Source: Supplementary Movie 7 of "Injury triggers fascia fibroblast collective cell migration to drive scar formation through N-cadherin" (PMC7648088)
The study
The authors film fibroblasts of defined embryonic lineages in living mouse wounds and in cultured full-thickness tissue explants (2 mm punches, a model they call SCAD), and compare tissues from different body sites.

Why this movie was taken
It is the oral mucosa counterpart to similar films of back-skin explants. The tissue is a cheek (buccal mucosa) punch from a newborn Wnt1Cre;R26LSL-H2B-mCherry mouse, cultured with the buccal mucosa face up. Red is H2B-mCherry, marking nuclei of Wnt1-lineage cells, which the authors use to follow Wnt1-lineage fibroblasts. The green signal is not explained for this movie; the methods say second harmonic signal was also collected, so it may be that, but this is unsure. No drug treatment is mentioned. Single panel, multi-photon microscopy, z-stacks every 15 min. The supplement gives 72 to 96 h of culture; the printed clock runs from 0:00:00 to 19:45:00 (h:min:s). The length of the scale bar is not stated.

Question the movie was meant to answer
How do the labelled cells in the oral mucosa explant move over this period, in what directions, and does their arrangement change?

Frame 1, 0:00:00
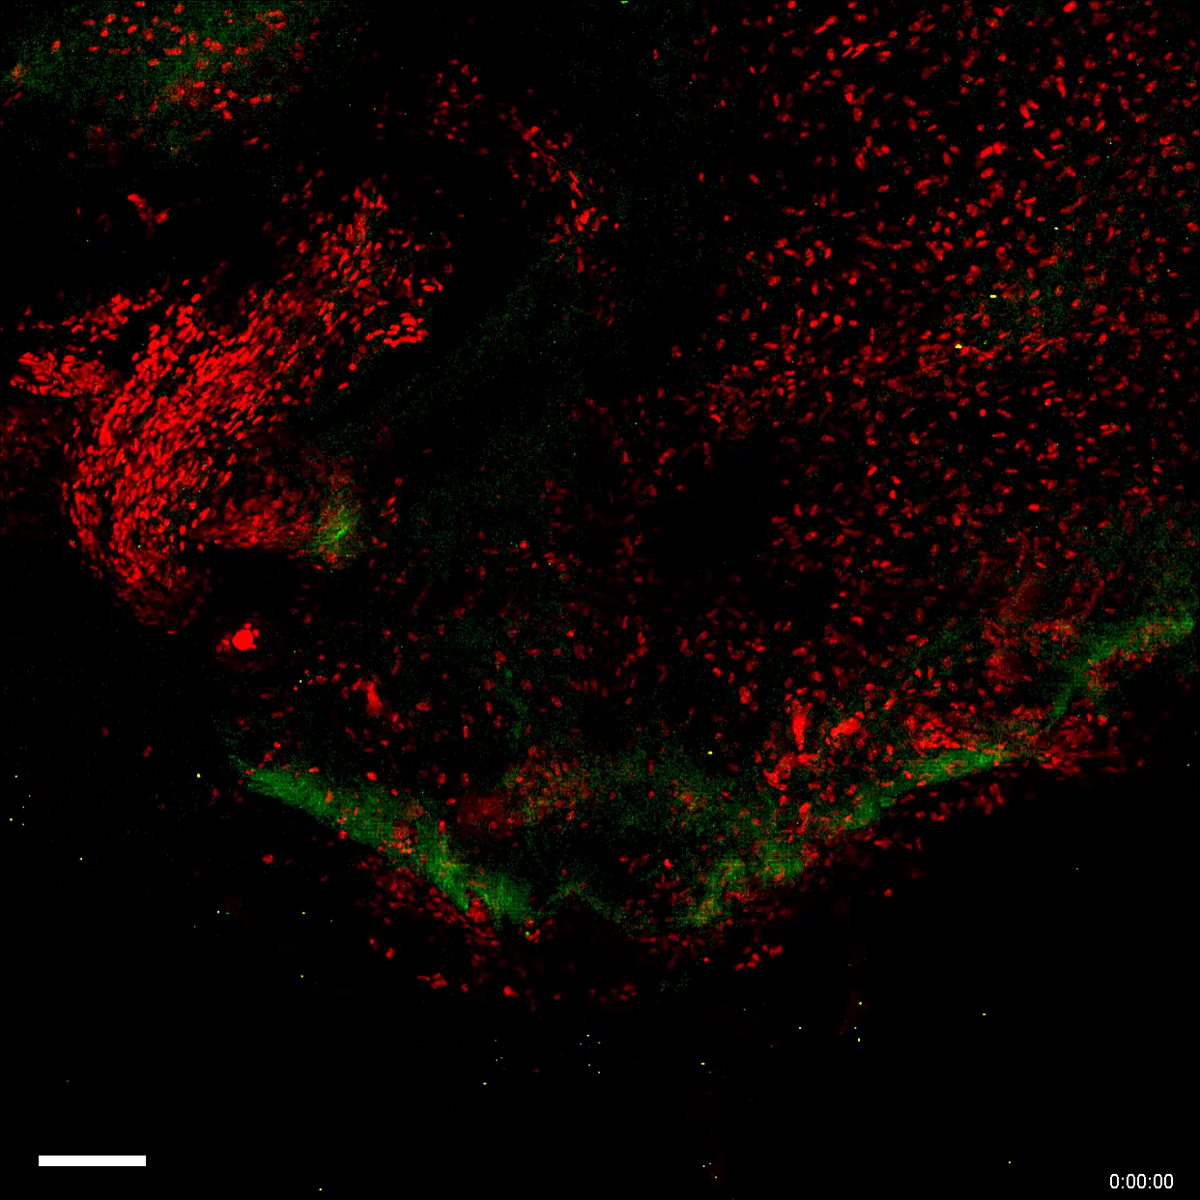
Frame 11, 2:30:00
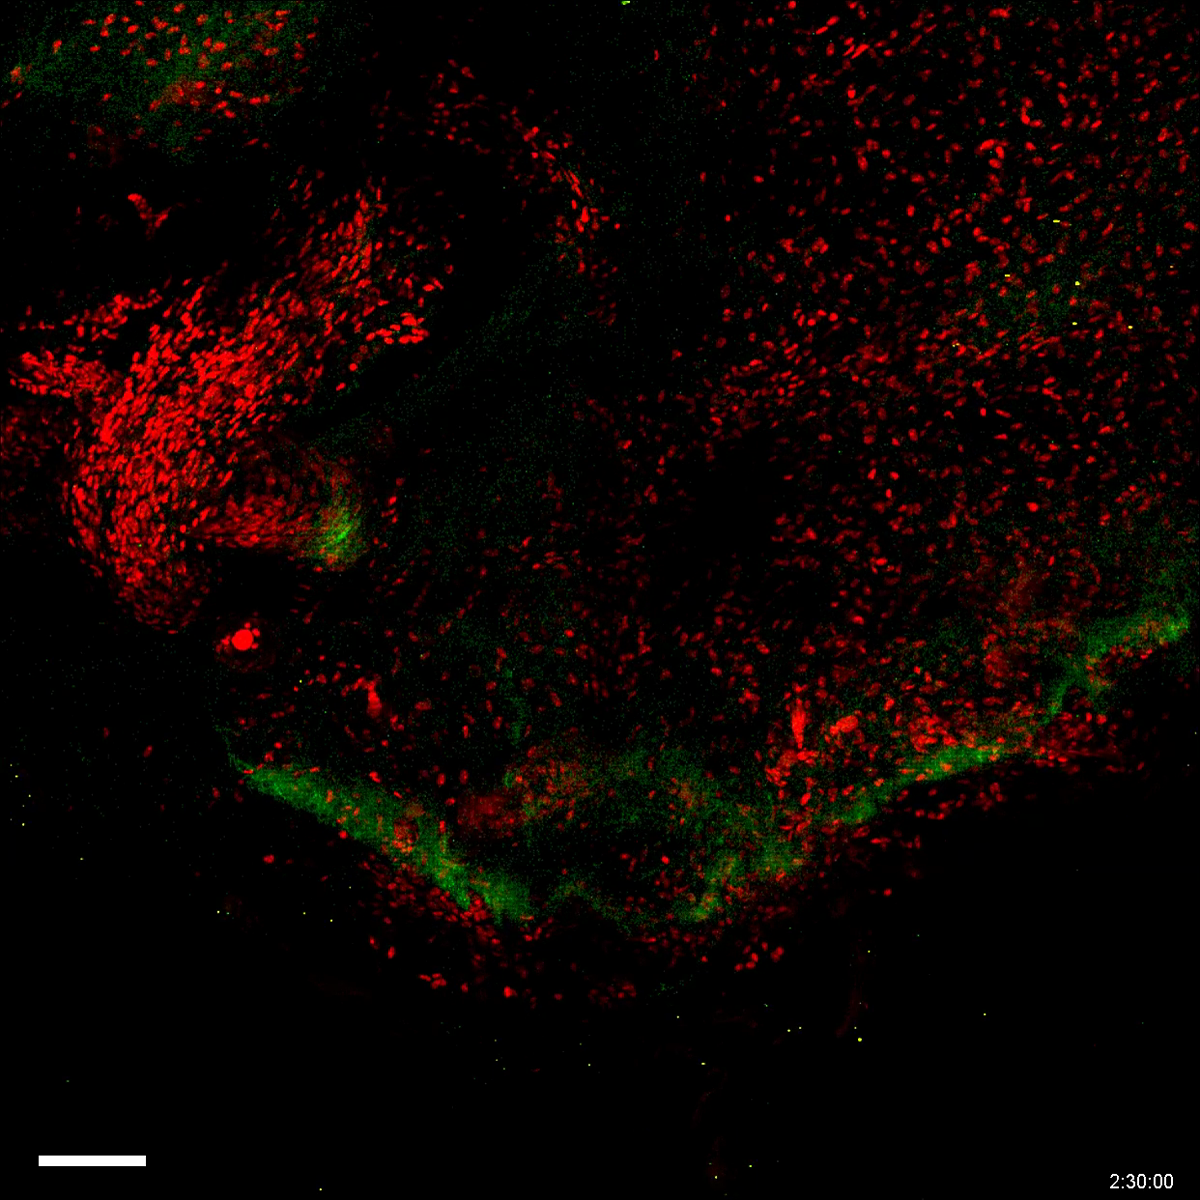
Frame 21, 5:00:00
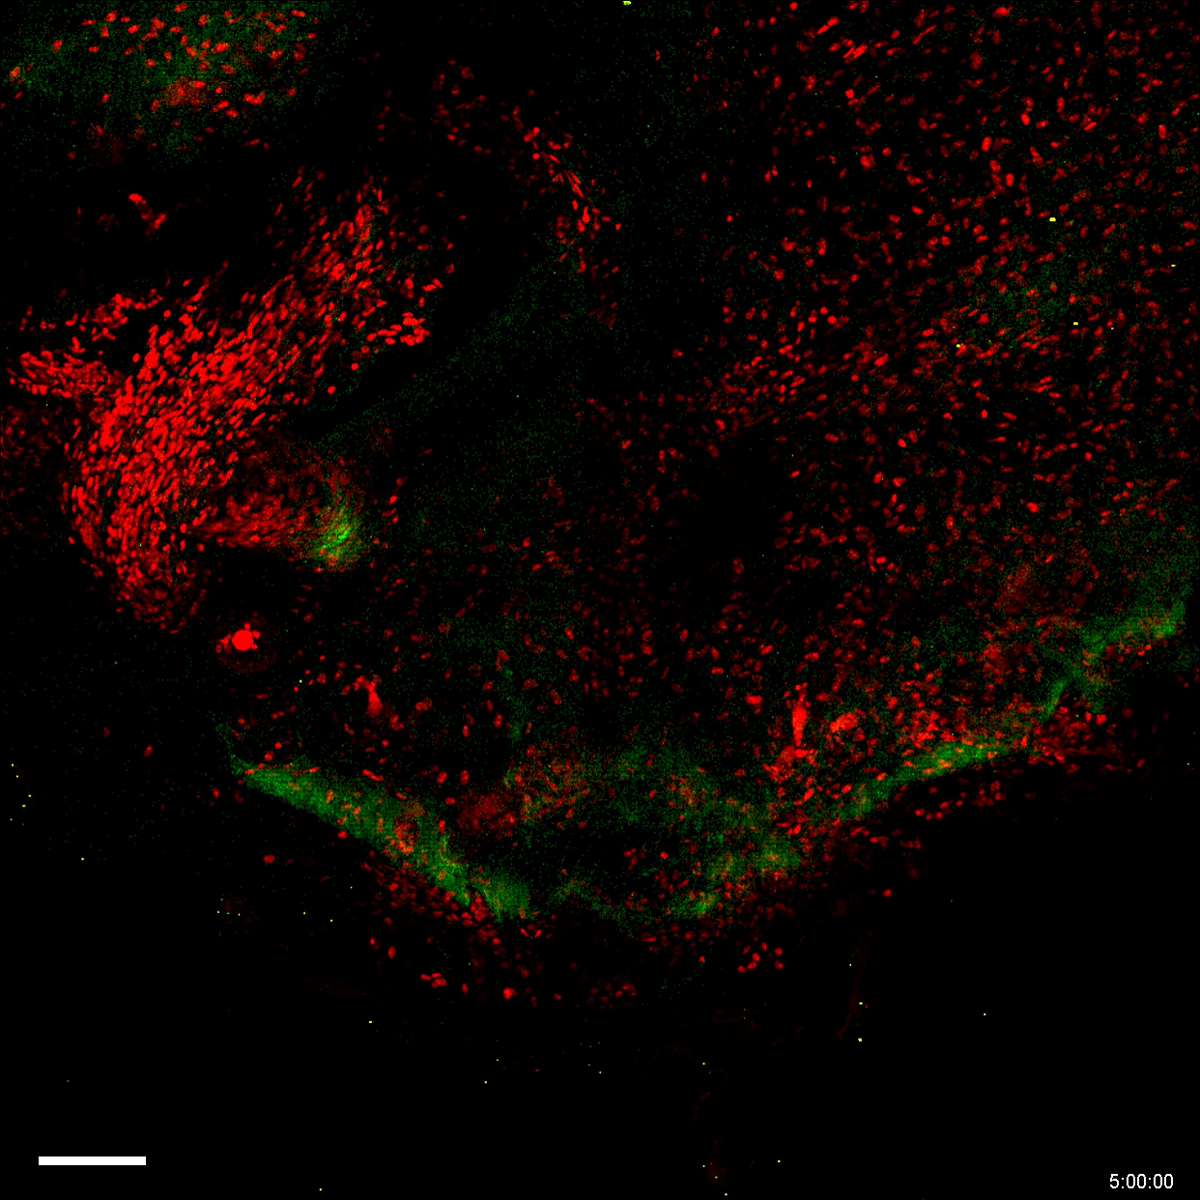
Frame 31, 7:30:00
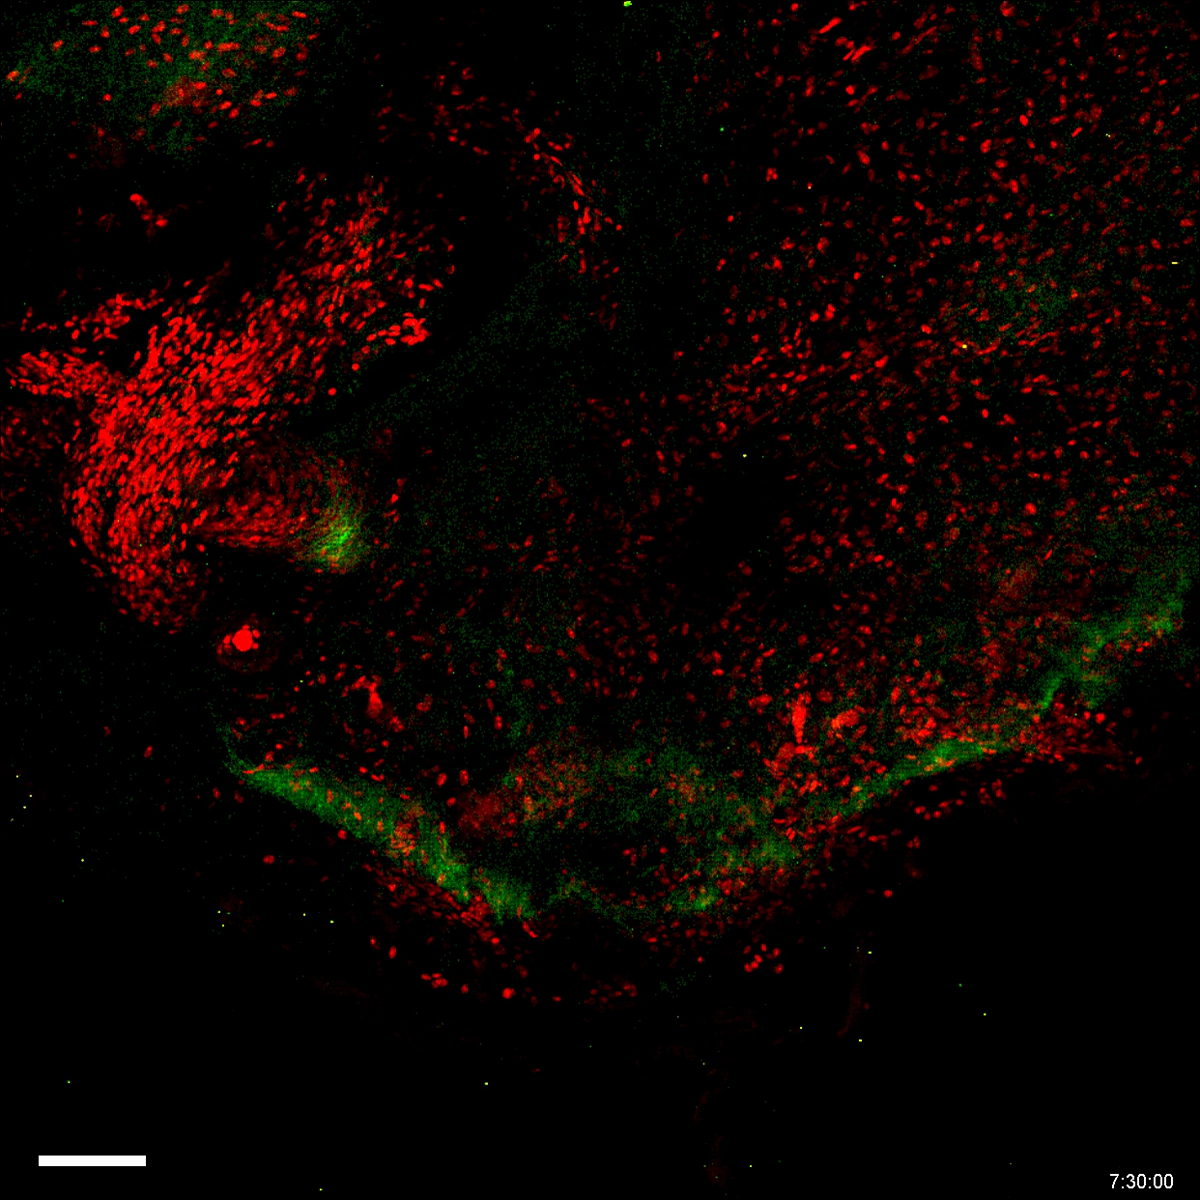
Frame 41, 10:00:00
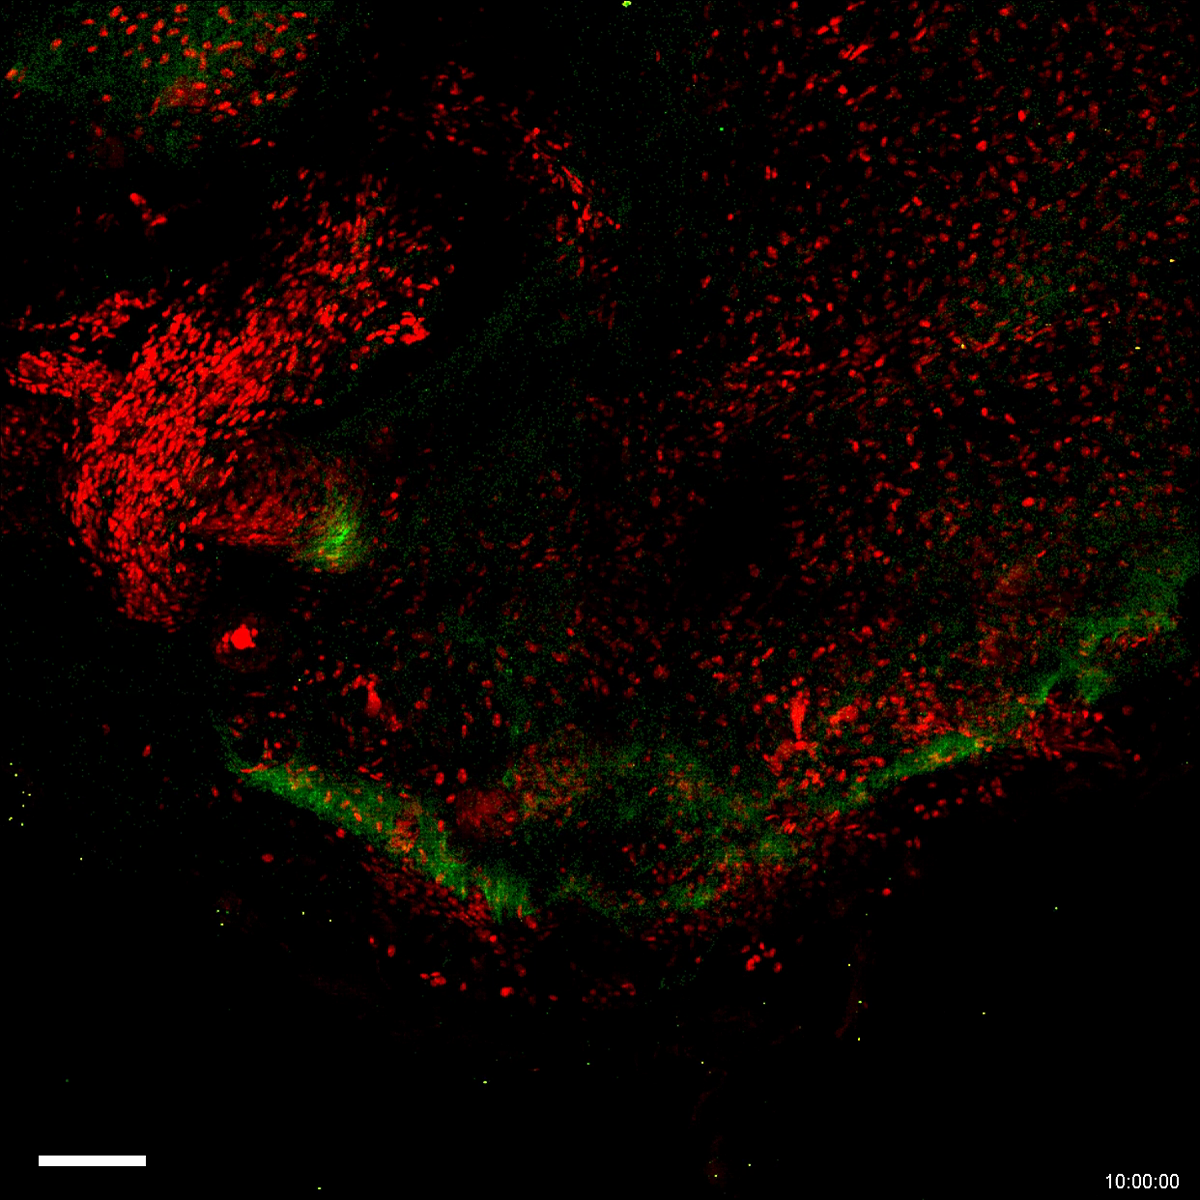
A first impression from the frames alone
One margin of the oral explant moves inward as a joined sheet of cells and band, about three days after cutting. Seen: nuclei and band on this side move inward together by roughly two nuclear lengths, while the bundle and near band move less than one. The pace is not a simple decay: by my earlier notes it peaks near 10:00 and slows after 17:30. Established: elastic recoil after cutting is usually largest early and then declines. Inference: late, steady motion with a mid-film peak fits active contraction better than leftover recoil. Recent mounting, settling or slow tilt could still produce it. If it is active, oral Wnt1-lineage fibroblasts may pull matrix locally without swarming.

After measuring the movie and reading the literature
One edge of a cheek explant creeps inward
In one cultured piece of newborn mouse cheek, filmed 72 to 96 h into culture according to the supplement, cells and a fibre-like band along one edge creep inward by about two nuclear lengths in 20 hours while the dense cell bundle stays still, but the movie cannot tell active pulling from passive relaxation or curling of the tissue.

The cause of this motion cannot be tested here: no film has killed or contraction-blocked oral tissue, and depth is lost in the projection. What can be tested is whether the edge moves. The explant is one punch of newborn mouse cheek with red Wnt1-lineage nuclei.

It moves. Just inside the band, about 573 of 636 track entries point inward, in 10 of 10 two-hour bins, after drift correction. The net shift before correction is about 27 px, or 2.3 nuclear lengths, while the dense bundle and the centre shift about 2 px. The green band, whose identity the authors do not state, shifts 24-37 px in 4 of 6 far segments; two could not be followed.

The first description needs three corrections. Cells outside the band lag at less than half the speed, so this is not one joined sheet: area there grows 26%, while area just inside shrinks 10-13%, from few triangles. The mid-film peak is within error; only the late slowing is clear. And part of the upper-right field drifts too.

I think ordinary explant shrinkage and curling is most likely, about 60%. The only other oral explant (Movie 9) narrows 4-6% in 12.5 h, fast first and then slowing, as in relaxation. Several results do not fit true compaction of the main explant: its outline does not clearly shrink, nuclear counts in the inner zone do not rise, and red signal near the edge stays flat. Brightness changes that differ between regions suggest some vertical motion, but this is inference. The nearly steady pace for about 17 h does not suit simple elastic recoil; slow creep, curling or active pulling would all allow it.

The paper says oral cells move stochastically, in no particular direction, and without the tensile forces and bending of back skin. Fig. 3 and the supplementary text do not describe this edge. In my 2D version of its similarity score, the edge reads 77 degrees at 15 min and 41 at 6 h, against 85 and 76 in the bundle, so short steps largely hide the flow. The main contrast stands: in the same tracker, the back-skin explant moves about five times faster in net terms and far more coherently.

What is left as new is small: a slow, aligned region in one oral explant described as directionless. Whether oral fibroblasts pull is untested. Blebbistatin, killed explants and 3D tracks would decide.

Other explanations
These overlap, since active pulling could drive curling.
1. Active contraction by oral Wnt1-lineage fibroblasts (about 20-25%). For: steady pace days after cutting, local compaction. Against: the speed maximum is within error; the other oral explant decays; no test of force.
2. Mostly out-of-plane tilt or curl, with little true shortening (about 30%, a form of the main reading). For: opposed regional brightness, no rise in nuclear count or red signal. Against: tracked nuclei at the edge keep their contrast (median ratio 0.98, 69 tracks).
3. A moving layer sliding over a slower one (about 20%). For: slow and fast tracks mixed at the fringe. Depth is not available.
4. Individual cells crawling together (about 10%). Against: the green band moves at a similar pace.
5. Stage drift (under 3%). Against: still bundle, centre and bottom cells.

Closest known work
Nearest: PMC7648088 (source, opened). Same: explant edges moving inward with shrinkage, shown for back skin. Differs: the oral flow is regional and slow (same tracker: net 0.88 against 4.54 px/h, step speed 2.72 against 5.16, the latter agreeing with the paper's 'half'; local cosine 0.28 against 0.86, oral edge 0.57). Left as new: only the existence of a slow aligned region in an explant described as directionless, n = 1.
PMC3206920 (opened): human gingival fibroblasts adhere and spread less than dermal ones and, it says, show weak alpha-SMA induction; cultured cells, no tissue motion.
PMC9266888 (abstract only): gingival fibroblasts contract collagen gels; gels, not tissue.
PMC11512274 (abstract only): excised cat skin shrinks by about a quarter; not oral, not live culture.

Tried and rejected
Stage drift: rejected from still regions, jumps removed. Strong mid-film peak: not upheld. Equal motion on both sides of the band: rejected. Shrinkage of the main explant's outline: not found, weak test. First patch-correlation and Movie 9 flow scripts gave nothing; Movie 9 was redone by patches, with noisy vectors (left edge +25.7 px, 16 patches; right -8.2 px, 40 patches), and its last frames jump, so the outline test stops at frame 51. The Movie 11 area at the higher threshold collapses late as the film dims and was ignored. Whether oral explants shrink less than back skin is not settled: width loss is about 4% in Movies 9, 5 and 11 alike, area loss 6-11%, 20% and 8%, one explant each.

